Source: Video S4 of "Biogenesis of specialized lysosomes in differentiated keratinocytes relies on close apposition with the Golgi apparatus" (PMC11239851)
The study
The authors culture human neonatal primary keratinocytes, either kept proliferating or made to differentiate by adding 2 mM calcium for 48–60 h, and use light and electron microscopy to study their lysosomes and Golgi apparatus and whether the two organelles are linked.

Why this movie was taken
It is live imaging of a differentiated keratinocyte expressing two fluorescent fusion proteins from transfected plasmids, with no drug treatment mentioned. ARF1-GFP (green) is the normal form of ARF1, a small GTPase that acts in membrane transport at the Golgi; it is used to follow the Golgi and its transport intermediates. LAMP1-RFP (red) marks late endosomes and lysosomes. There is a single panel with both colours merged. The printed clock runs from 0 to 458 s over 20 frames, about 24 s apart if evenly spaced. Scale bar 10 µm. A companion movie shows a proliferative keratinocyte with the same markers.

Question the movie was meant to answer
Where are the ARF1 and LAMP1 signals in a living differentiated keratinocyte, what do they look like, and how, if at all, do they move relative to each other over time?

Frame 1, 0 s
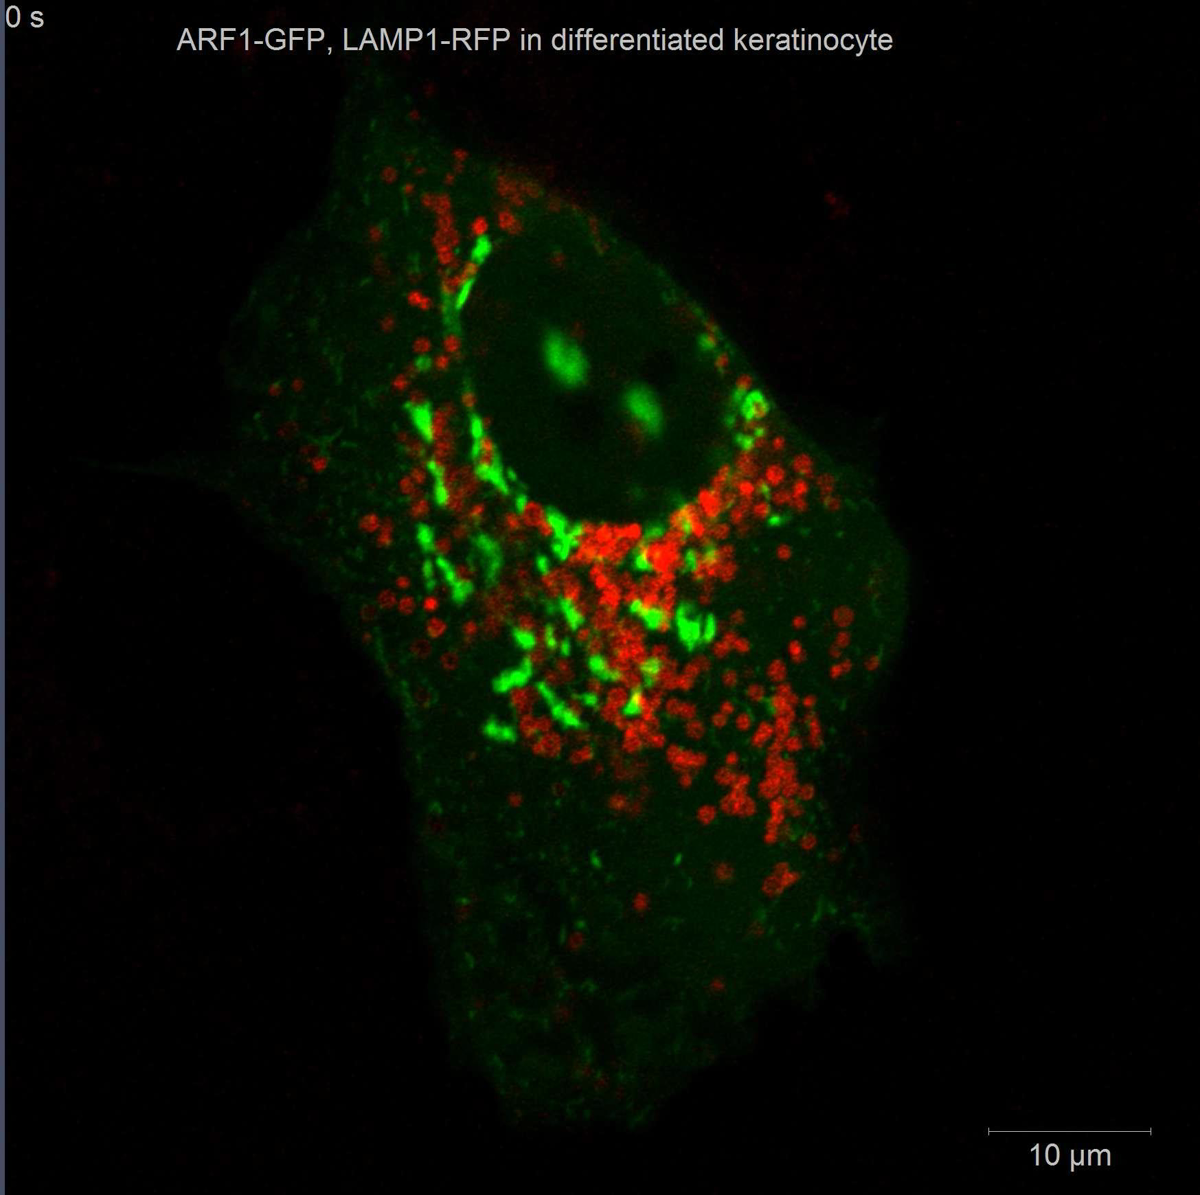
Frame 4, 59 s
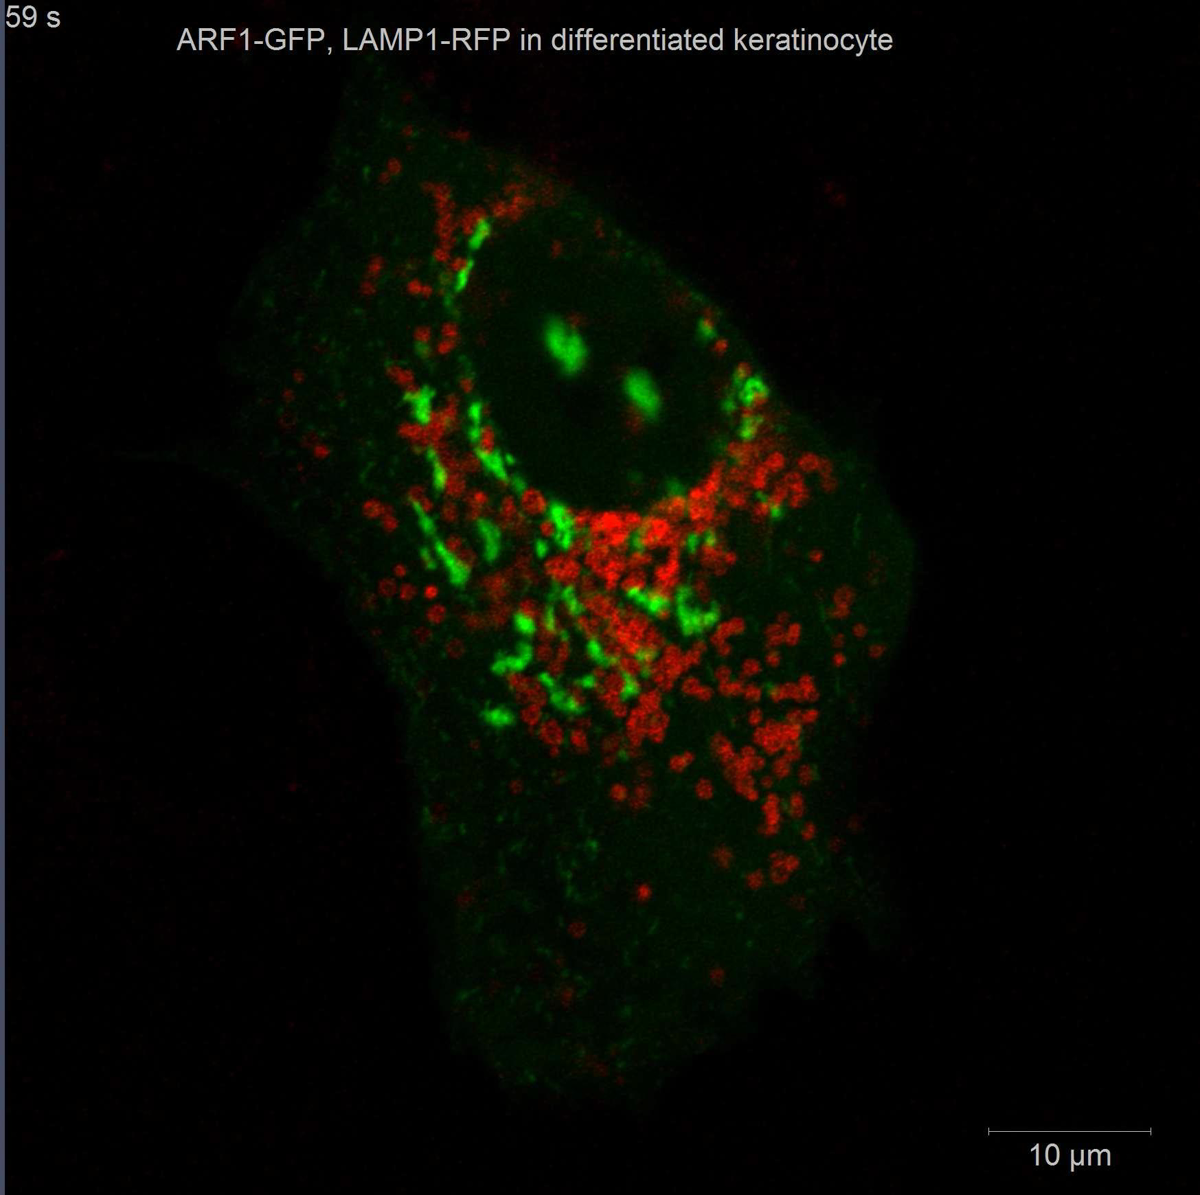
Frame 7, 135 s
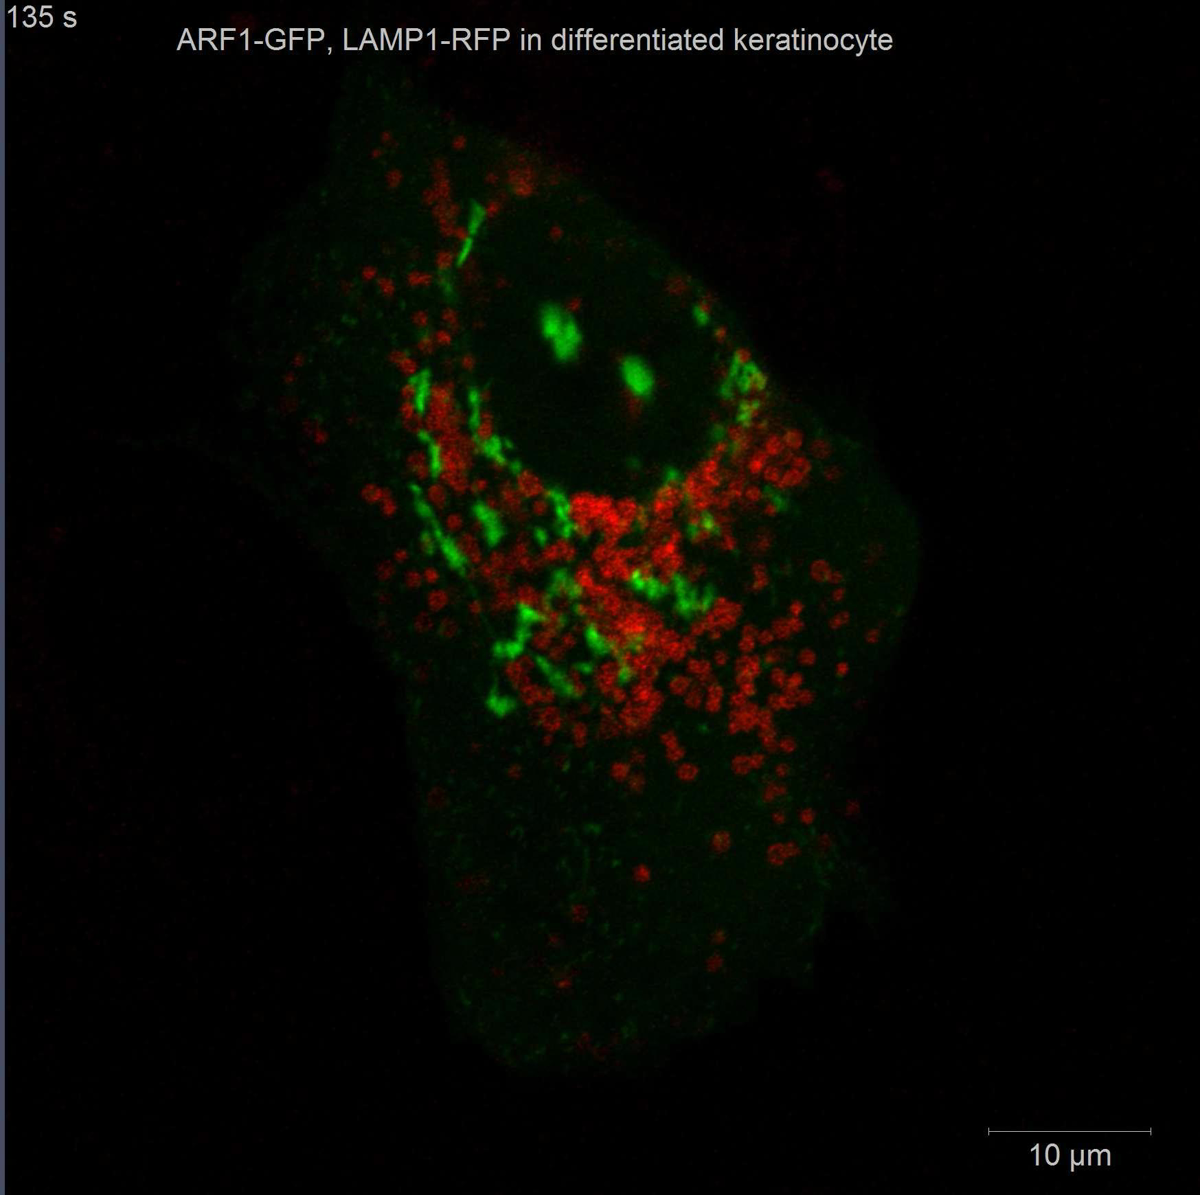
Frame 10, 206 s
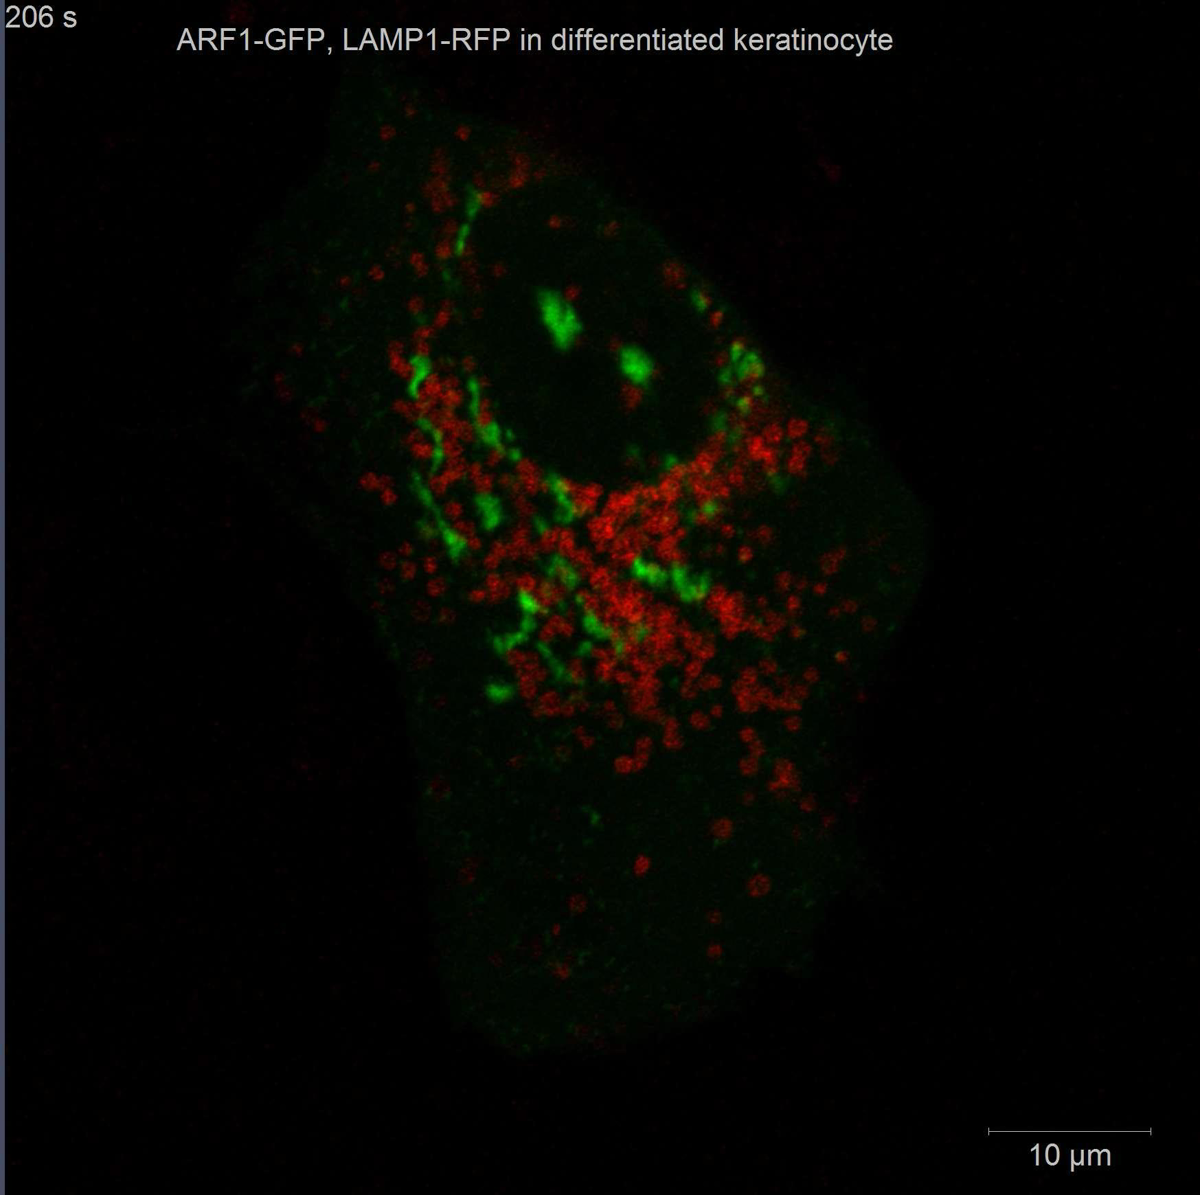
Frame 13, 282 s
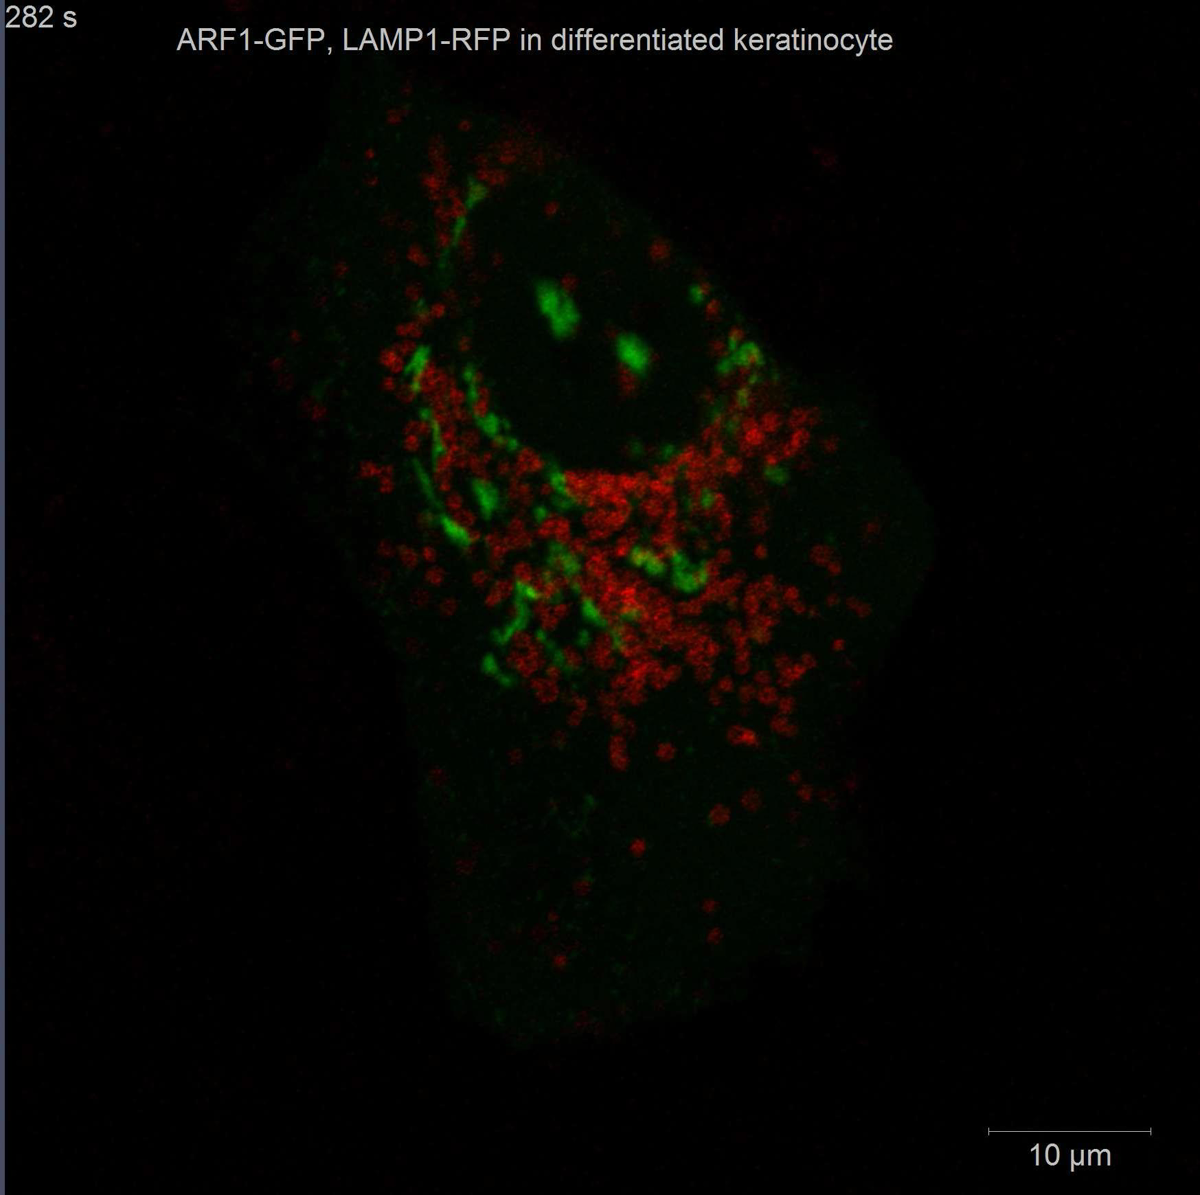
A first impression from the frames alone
A fixed ARF1-LAMP1 pair inside the nuclear outline, with ARF1 apparently fading later than in the cytoplasmic Golgi. Seen: both ARF1 patches move with the nucleus. The LAMP1 cap stays against the same patch in essentially every frame while cytoplasmic lysosomes constantly regroup. The cap is blurred and does not resolve as rings. One patch becomes lobed by about 83 s. By eye, the patches become relatively prominent around 180-280 s as cytoplasmic ARF1 elements dim, and fade later; this is not measured. Inference: membrane trapped in a deep envelope fold or pressed above or below the nucleus would be immobile and bleach or exchange differently. ARF1 in a nuclear body is an alternative, but would not readily explain the adjacent LAMP1, a transmembrane protein. If this is Golgi plus lysosome in an invagination, it is the most stable pairing in the cell and not addressed by the background.

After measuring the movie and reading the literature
Golgi-lysosome pair over or inside the nucleus
In one skin cell, two Golgi-marker patches with lysosome-marker spots stay fixed against the nucleus for over seven minutes, and their apparently slower fading is probably mostly a small, temporary change in microscope focus.

The evidence is one cell and one focal plane. No z-stack, envelope marker, second Golgi marker or FRAP is available, so where the patches lie and what they are cannot be settled.

In that cell, two ARF1-GFP patches inside the nuclear outline travel with the nucleus, about 4.8 and 5.0 µm in 458 s, keeping their spacing and orientation. A LAMP1-RFP cap stays under one of them in 20 of 20 frames, and a smaller LAMP1 spot accompanies the other; a further fixed LAMP1 spot touches neither. The pairing is real, but I have no valid chance level for it. The patches are not nucleoli: two dark holes beside them match the dark nucleoli of the proliferative ARF1 cell, which has no patches.

The later fading is real in the pixels for 2 of 2 patches. Cytoplasmic Golgi falls to 54% by 206 s while the patches remain at 100-107%; they then fall faster, ending at 46-48% against 30%. Saturation does not create this. But the patch/Golgi ratio rises to about twofold and then partly drops. Over the same interval the nucleolus-like holes lose and regain contrast, patch 1 sharpens and softens, and the LAMP1 beside both patches brightens by about half and returns, although red elsewhere bleaches steadily. Two colours changing together favour a reversible focus shift (about 0.75). Against it, patch 2 does not sharpen at the right time, the lone LAMP1 spot follows only weakly, and the patches end 1.2-1.6 times above Golgi. A residual difference in bleaching or ARF1 exchange is therefore not excluded.

The likeliest biology, by inference, is Golgi and lysosome pressed on or grooved into the nuclear surface (about 0.6). A deep envelope pocket remains possible (0.25) and an ARF1 aggregate less so (0.13). One of four other movies, S3, has a comparable green-and-red haze fixed inside the nuclear outline, with no fading plateau; HeLa cells in Fig. S6F show Golgi over the nuclear area. The fixed differentiated ARF1 cell in Fig. S2A shows no patches, so this may be peculiar to the filmed cell.

Fig. 6A prints this very cell with the patches unmarked, and I found no discussion of them. The nearest paper opened, Rappa 2017, reports late endosomes in nuclear invaginations near nucleoli but no Golgi enzyme there. Proven Golgi in a fold would be a modest extension. This movie offers only a lead, and the fading should not be used as support for a trapped compartment.

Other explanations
(1) Deep envelope invagination with Golgi plus lysosome, about 0.25. For: crisp nuclear outline and nucleolus-like holes in the same plane, patches close to the holes, rigid motion. Against: patch brightness and hole contrast run oppositely, suggesting different depths (indirect); Rappa 2017 did not see a Golgi enzyme in such invaginations. Untested: no envelope marker.
(2) Nuclear ARF1 body or aggregate, about 0.13. For: large, smooth, stable. Against: LAMP1 beside 2 of 2 patches; absent in S5 and in the T31N cells shown, though those are few cells and other conditions.
(3) ARF1-labelled nucleoli, below 0.02: nucleolus-like regions are separate dark holes.
(4) Saturation or display creating the fading difference, below 0.05.
(5) Protected or slowly exchanging ARF1: may explain the residual 1.2-1.6-fold and is compatible with 1 or 2; does not by itself predict the reversible red rise. Dim cytoplasmic elements can also decay late (e.g. 526,489), so delayed decay is not unique to the patches.

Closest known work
Nearest opened: PMC5362417 (Rappa 2017, passages read): Rab7 late endosomes in SUN2-marked nuclear envelope invaginations, often close to nucleoli, seen live too, in about 35-45% of cells. Same: late-endosomal marker in the nuclear outline near nucleoli. Differs: marked envelope; Golgi enzyme not observed there. Left as new, if an invagination were proven: Golgi marker together with lysosomes, in a keratinocyte.
PMC9243388 (review, passages read): nuclear invaginations, often near nucleoli; late endosomes in them.
Abstracts only: PMC4579783 (nuclear envelope-associated endosomes of limited mobility); PMC10415338, PMC8363911 (Rab7 / VAP-A / ORP3); PMC7538976 (membrane-bounded nuclear inclusions with organelles in hepatocytes).

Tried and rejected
Nucleolar identity, saturation and simple red bleed-through rejected. The automatic nuclear mask for a chance-proximity test leaked into cytoplasm (121,776 px), so there is no valid chance level for LAMP1 lying next to the patches. Patch 2 sharpness failed to support the focus reading. Automatic Golgi tracks in a check included caption and scale-bar text (value 1.00), which I ignore. Video S3 haze is only slightly less sharp than its rim Golgi (0.140 against 0.164), so S3 is not proof of out-of-focus Golgi. Literature searches found no direct match.

